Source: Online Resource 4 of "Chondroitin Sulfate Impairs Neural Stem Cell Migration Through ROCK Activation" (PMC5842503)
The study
The authors culture neural stem cells from the subventricular zone of adult C57BL/6 mice and test how chondroitin sulfate (CS), a sugar chain of proteoglycans found in the glial scar after brain injury, affects their migration, protrusions and adhesions.

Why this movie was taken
It belongs to a comparison of cell-matrix adhesions in cells plated on laminin alone or on laminin coated with CS. The file has only a number as its caption; from the order in which the text cites the movies, this is probably a cell on laminin + CS, but the substrate is not labelled. The single grey-scale panel shows paxillin-GFP, which marks adhesions, introduced by nucleofection. TIRF microscopy shows only fluorescence close to the glass. Imaging began about 40 min after plating, with one frame every 3 s for 8 min (161 frames). There is no printed clock or scale bar.

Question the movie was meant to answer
What size and shape are the paxillin-GFP adhesions near the cell edge, and do they change over the 8 min, and if so how?

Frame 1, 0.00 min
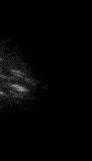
This neural stem cell grips its substrate through integrins, which bind laminin outside and gather paxillin, talin, vinculin and other adaptors inside, linking the matrix to actin. In other migrating cells, small nascent adhesions form under the advancing edge. Many dissolve within a minute or two, while those that engage actin under myosin tension lengthen along the pulling direction and recruit more paxillin. Paxillin also scaffolds FAK and Rac/Rho regulators, so adhesions both carry force and steer protrusion. The experiment asks whether CS alters this cycle, perhaps by masking laminin or signalling through CS receptors. This cell is probably on laminin + CS, but that is unconfirmed.

About 40 min after plating, the cell already holds elongated adhesions in what looks like a tapering protrusion. The strongest paxillin-GFP cluster is a spindle set back from the tip, with two thinner parallel streaks beside it and further ones toward the cell body. Their shared alignment with the protrusion suggests that actin bundles are pulling on them, though actin is not labelled. Toward the tip, paxillin forms only weak patches, possibly young adhesions or membrane lying near the glass; the dim, compressed image could hide small dots. Without a scale bar I can compare sizes only relatively, and one frame cannot show turnover.

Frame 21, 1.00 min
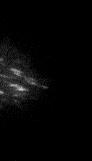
The cell is strengthening its grip toward the tip of the protrusion. Where paxillin was barely detectable, a narrow streak builds up over the minute, clear by about half a minute and stronger by the end, and the patch behind it also gains paxillin. Both stay almost in place and lie along the protrusion's axis, which favours young adhesions over mere membrane near the glass. Probably integrins holding the matrix there are engaging actin, and tension on talin and its partners is bringing in more adaptors, paxillin among them.

The older spindle farther back persists without obvious sliding, though its paxillin now looks concentrated into two joined segments, and the paired streaks beside it have brightened and look more like one. A brief focus loss at 0.35 min and sharper focus afterwards could explain some of this, but the tip gains relative to the spindle, so local recruitment is likely. No established adhesion disassembles here, and the tip does not clearly advance.

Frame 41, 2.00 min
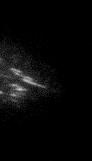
The cell is joining its two young grips near the tip into one long, narrow adhesion, now the most prominent in view, while thin membrane slides out past it. Paxillin fills the gap between the tip streak and the patch behind it: a faint bridge forms by about 1.35 to 1.5 min and becomes nearly continuous by 2 min. The outer end stays nearly fixed, slipping slightly inward, and the adhesion lengthens on its cell-body side. This fits growth along an actin bundle, as seen in U2OS cells (PMC3726642), although neither actin nor force is visible here.

From about 1.2 min, faint diffuse paxillin-GFP also spreads ahead of the tip and along both sides of it. By 2 min it reaches about half the long adhesion's length farther out, with no distinct adhesions in it yet. Actin assembly is probably pushing the edge forward from behind this new anchor.

The rear patch resolves into two parallel streaks, only one of which joins the tip. The paired streaks farther back are again distinct, so their earlier apparent merging was probably limited resolution. The older spindle stays in place but loses about a quarter of its paxillin, while a small adhesion beside it gains some, so remodelling differs locally.

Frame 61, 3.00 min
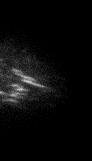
The cell is now building grip along the flank of the protrusion while consolidating the long adhesion near the tip. On the flank beyond the older spindle, where paxillin had been only faintly and unsteadily visible, it gathers into streaks from about 2.35 min that are distinct by 3 min. They are already elongated when they become clear, as expected if actin aligns them early, though smaller precursors could be missed here. Next to them, paxillin also increasingly links the small adhesion to one nearer the cell body.

The second of the parallel streaks behind the tip has lengthened toward the cell body, nearly joining one of the older paired streaks by 2.85 min. As with the first streak, the gap fills in place, so paxillin is probably recruited along a shared actin bundle. The tip adhesion persists with its outer end nearly fixed, suggesting a stable anchor, and the spindle holds the paxillin it had at 2 min.

The thin membrane ahead of the tip advances a little farther and, after about 2.4 min, spreads sideways, so by 3 min the leading edge is broad and rounded. It carries only weak patches of paxillin so far, so protrusion runs ahead of adhesion.

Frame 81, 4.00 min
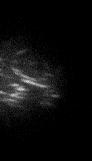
The cell is now planting new grips in the territory it has spread over beyond its long tip adhesion. Ahead of that adhesion, a faint paxillin spot at 3.15 min becomes a distinct short streak by about 3.5 to 3.65 min; its outer end then stays nearly in place while its inner end creeps toward the cell body. Weaker streaks form beside it, and another becomes clear on the opposite flank by 3.85 min. The foremost edge has paused, with only that flank still widening, so these adhesions gather behind a nearly stationary front rather than keeping pace with it. In spreading fibroblasts, nascent adhesions likewise form in the lamellipodium and slow the inward actin flow within seconds (PMC2535565), which would provide a firm base here, although actin is not labelled.

The flank streak tilts outward, away from the main axis, so the new adhesions splay roughly radially. The front therefore looks more like a broad fan than the tapering protrusion I first described, with actin probably pulling inward from several directions.

The long adhesion gains paxillin along its outer part until about 3.65 min, its parallel partner persists, and the older cluster behind them remains. The cell is thus adding adhesions ahead without visibly dismantling its established anchors.

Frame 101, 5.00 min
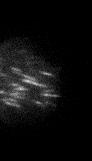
The cell is converting its newest front adhesions into stronger grips while the edge makes no clear further advance. The foremost streak keeps its outer end nearly fixed and extends toward the cell body by about 4.35 min, then gains paxillin along its inner part by 4.85 min. The streak across the fan brightens and lengthens mainly after 4.45 min. On the opposite side of the front, a weak young streak fades at its outer end as paxillin builds up on its inner side, so by about 4.5 min it has become a compact adhesion roughly a third of the long adhesion's length nearer the cell body. Either it slides inward with retrograde actin flow or it loses adaptors in front and gains them behind; paxillin alone cannot tell.

Selective turnover is now visible. The outward-tilted flank streak weakens, mainly after 4.85 min, and is faint by 5 min, so it probably failed to mature, although membrane lifting from the glass could also dim it. The parallel partner loses paxillin midway and separates into two segments. The outer third of the long adhesion loses about a third of its paxillin while its inner part holds. Farther back, one cluster becomes more diffuse while a streak strengthens along its outer flank, suggesting that grip is being redistributed locally.

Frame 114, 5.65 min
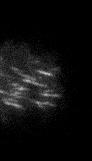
The cell is pushing its edge out again and shifting paxillin from its older central anchor to grips nearer the edge. After the pause since about 3 min, the front advances slightly and the flank beyond the fan streak moves out by roughly half the long adhesion's length between 5 and 5.65 min. In this newly covered zone a faint, outward-tilted streak appears from about 5.3 min, while the earlier flank streak farther back has all but gone.

The long adhesion keeps its position but dims along its whole length from about 5.2 min, most at its outer end, continuing the loss that began there. The streak across the fan brightens by about half and extends slightly inward. Bleaching or a uniform focus change would not produce these opposite trends, so the long adhesion is probably losing adaptors locally, perhaps as newer adhesions take over some of the load. It has not disassembled.

On the opposite side of the front, the compact adhesion links with weak patches nearer the edge and becomes a longer, slightly bent streak by 5.45 to 5.65 min. This growth is outward, unlike the earlier inward lengthening, and probably joins neighbouring young adhesions. Faint paxillin again bridges the parallel partner's segments, so their separation was incomplete. The foremost streak holds its place.

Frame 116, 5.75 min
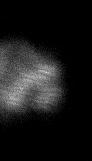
The adhesions have probably not changed. Within one 3 s step every paxillin streak, old and young, blurs into a diffuse glow, which points to focus loss rather than disassembly. In other cells even short-lived nascent adhesions last about a minute (PMC7746844), and here adhesions fade one by one, as the outward-tilted flank streak did earlier. Sudden detachment is also unlikely: lifting from the glass should darken the TIRF signal, whereas here the total paxillin-GFP signal rises by more than half in the first step and further in the second. The fan keeps its broad outline, and the glow still concentrates over the rear cluster and the front adhesions, with the paxillin-poor gap between them. The rise is also too abrupt to be recruitment; probably the illumination or focal plane shifted and now takes in fluorescence from deeper in the cell.

By 5.75 min, a thin trace of the streak across the fan reappears in its former place, so that grip at least appears to persist. Growth or loss of the other adhesions cannot be judged here, and whether the long adhesion keeps losing paxillin must wait for sharp focus.

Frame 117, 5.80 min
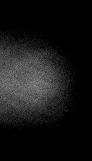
The cell has probably not changed its grip in this 3 s step: focus has slipped further, so the paxillin-GFP pattern cannot be read. The glow dims in the middle but spreads past the fan's former edge, and the paxillin-poor gap between the rear cluster and the front adhesions fills in. Light spread out from structures still near the glass would do this. Disassembly would release paxillin from individual adhesions, usually over tens of seconds or more, and retraction would pull the signal inward rather than widen it.

The streak across the fan is no longer visible, as expected when every structure is this far out of focus, so its disappearance says nothing about that adhesion. Whether the long adhesion goes on losing paxillin, and whether the bent streak opposite keeps growing, stays open until focus returns.

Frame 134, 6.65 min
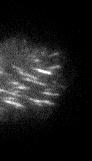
The cell's grips have come through intact, and it is now planting more along the flank of the fan. By 5.95 min the established streaks are back in their former places, confirming that the blur was focus loss. The diffuse signal has roughly doubled at the same moment, so illumination or focal plane has changed and only adhesions within the same frame can be compared. The streak across the fan is now clearly the strongest. The long adhesion, comparable to it before the blur, is much weaker beside it, so it has continued to lose paxillin relative to its neighbours; it then holds until about 6.5 min and starts to fall again. The foremost streak has also lost ground relative to the others. The long adhesion's parallel partner is largely continuous and now about as strong, and the bent streak opposite persists with a slight gain.

Beyond the fan streak, the outward-tilted adhesion gains paxillin, fastest after 6.35 min. A second one farther along that flank is faint at 6.35 min and distinct by 6.65 min. Both point outward, and the flank edge is moving out with them, so integrins there are probably engaging matrix under spreading membrane while actin aligns them radially. Faint signal also extends ahead of the front from about 6.6 min, probably thin membrane.

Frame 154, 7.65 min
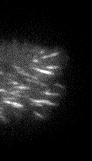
The cell is widening its grip around the fan while its older central anchors lose paxillin. The newest flank adhesion lengthens toward the cell body throughout the minute, with its outer end nearly fixed; its neighbour's paxillin shifts toward its inner part by about 7 min and then slowly declines. This repeats the inward maturation seen earlier, probably along actin bundles. On the opposite flank, a radially tilted streak appears faintly around 7.15 min and is distinct by 7.5 min. A short one at the front, faintly visible from about 6.85 min, becomes clear by 7.65 min, where integrins are probably engaging newly covered matrix, although the edge there makes no clear further advance.

The long adhesion and its parallel partner dim progressively in place, the long one losing most of its remaining paxillin by about 7.3 min. The fan streak stays prominent but has passed its peak and weakens by about a fifth, while the bent streak and the flank streaks on both sides brighten. These opposite trends argue against bleaching as the sole cause. Slow adaptor release from the central anchors, perhaps as tension shifts to outer adhesions, is likely, but neither has disassembled.

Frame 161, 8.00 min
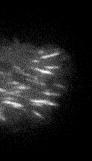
The cell finishes the movie still moving its grip outward: its central anchors keep losing paxillin while the flank adhesions consolidate. The long adhesion and its parallel partner are reduced to faint, broken traces in place, nearing disassembly but not gone. The newest flank adhesion gains paxillin along its inner part, and the tilted streak on the opposite flank strengthens steadily, probably as actin aligns and reinforces both. The bent streak gains a little, the fan streak weakens slightly but stays prominent, and the short front streak persists but stays weak, with no clear edge advance.

Over the 8 min, this cell's adhesions near the edge are mostly elongated and roughly radial. They appear as faint spots or short streaks, lengthen toward the cell body or join neighbours over about a minute, and then persist or fade over a few minutes. Several shift their paxillin inward while young; once established they stay nearly fixed. Turnover is therefore selective, with old and new grips coexisting. Whether CS shapes this pattern cannot be judged from one cell on an unlabelled substrate, and without a scale bar sizes remain relative.

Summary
The neural stem cell grips its matrix through integrins that recruit paxillin and, probably, couple to actin under myosin tension. At 0 min a few aligned adhesions lie in what looks like a tapering protrusion. Over 1 to 2 min, young grips near its tip join into one long adhesion, mainly by paxillin filling in on the cell-body side. Thin membrane meanwhile slides out past this anchor, from about 1.2 min, and the edge is broad by 3 min. The front then pauses, and from 3.15 min the cell plants new streaks that splay into a fan. Some mature, while a flank streak fades between about 4.85 and 5.3 min. The long adhesion loses paxillin at its outer end from about 4 min and along its whole length from about 5.2 min. The edge moves out again between 5 and 5.65 min, mostly on one flank. The blur from 5.70 to 5.90 min is focus loss, since the streaks return in place by 5.95 min; diffuse brightness doubles across it, so only adhesions within one frame can be compared. From 6.35 to 8 min flank adhesions strengthen as the long adhesion and its partner dwindle to traces. The cell thus moves its grip outward by bursts of spreading followed by building and dismantling of adhesions.

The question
Partly answered. The adhesions near the edge are mostly narrow, elongated streaks, with some short ones and compact spots. At 0 and 3.00 min they are nearly parallel; by 8.00 min their axes fan over about 50 degrees. Most front streaks at 8.00 min are about a third to three quarters as long as the long adhesion was at its peak. They do change: new ones appear, lengthen or join over about a minute, then persist or fade. About seven streaks and two compact adhesions occupy the front at 8.00 min, against only weak patches near the tip at 0 min; 3.00 and 5.65 min show the transition. Absolute sizes cannot be given without a scale bar, and dots below the resolution may be missed. The movie cannot show whether CS is responsible, because the substrate is unlabelled and the movie holds no control cell.

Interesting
1. The long adhesion is built and nearly lost within about 7 min, while several outer ones brighten, so load may pass to newer grips. By comparison, elongated adhesions in U2OS cells on fibronectin last about 55 min on average (PMC3726642), although most adhesions in NIH 3T3 cells last under 10 min (PMC3136503). The opposite trends are clear; load transfer is a guess. Traction-force microscopy with paxillin imaging, or laser-cutting an outer actin bundle, would test it.

2. Established adhesions lengthen inward from a nearly fixed outer end, but some younger streaks shift bodily inward first, and the bent streak then grew outward, probably by joining younger patches. I am fairly sure of the directions, less so of the cause: sliding with retrograde flow, or loss in front and gain behind. In U2OS cells, adhesion growth rate follows actin flow and bundling rather than the level of tension (PMC3726642). Imaging actin flow with paxillin, with mild myosin or formin inhibition, could separate these.

3. Age alone does not predict fate. One young flank streak had gone by about 5.3 min, yet part of the original spindle persists at 8 min, outlasting the later-built long adhesion. Local matrix, tension or FAK signalling might decide. Confidence is moderate, since the cluster around the spindle remodels. Tracking many adhesions on patterned laminin and CS, with and without FAK inhibition, would help.

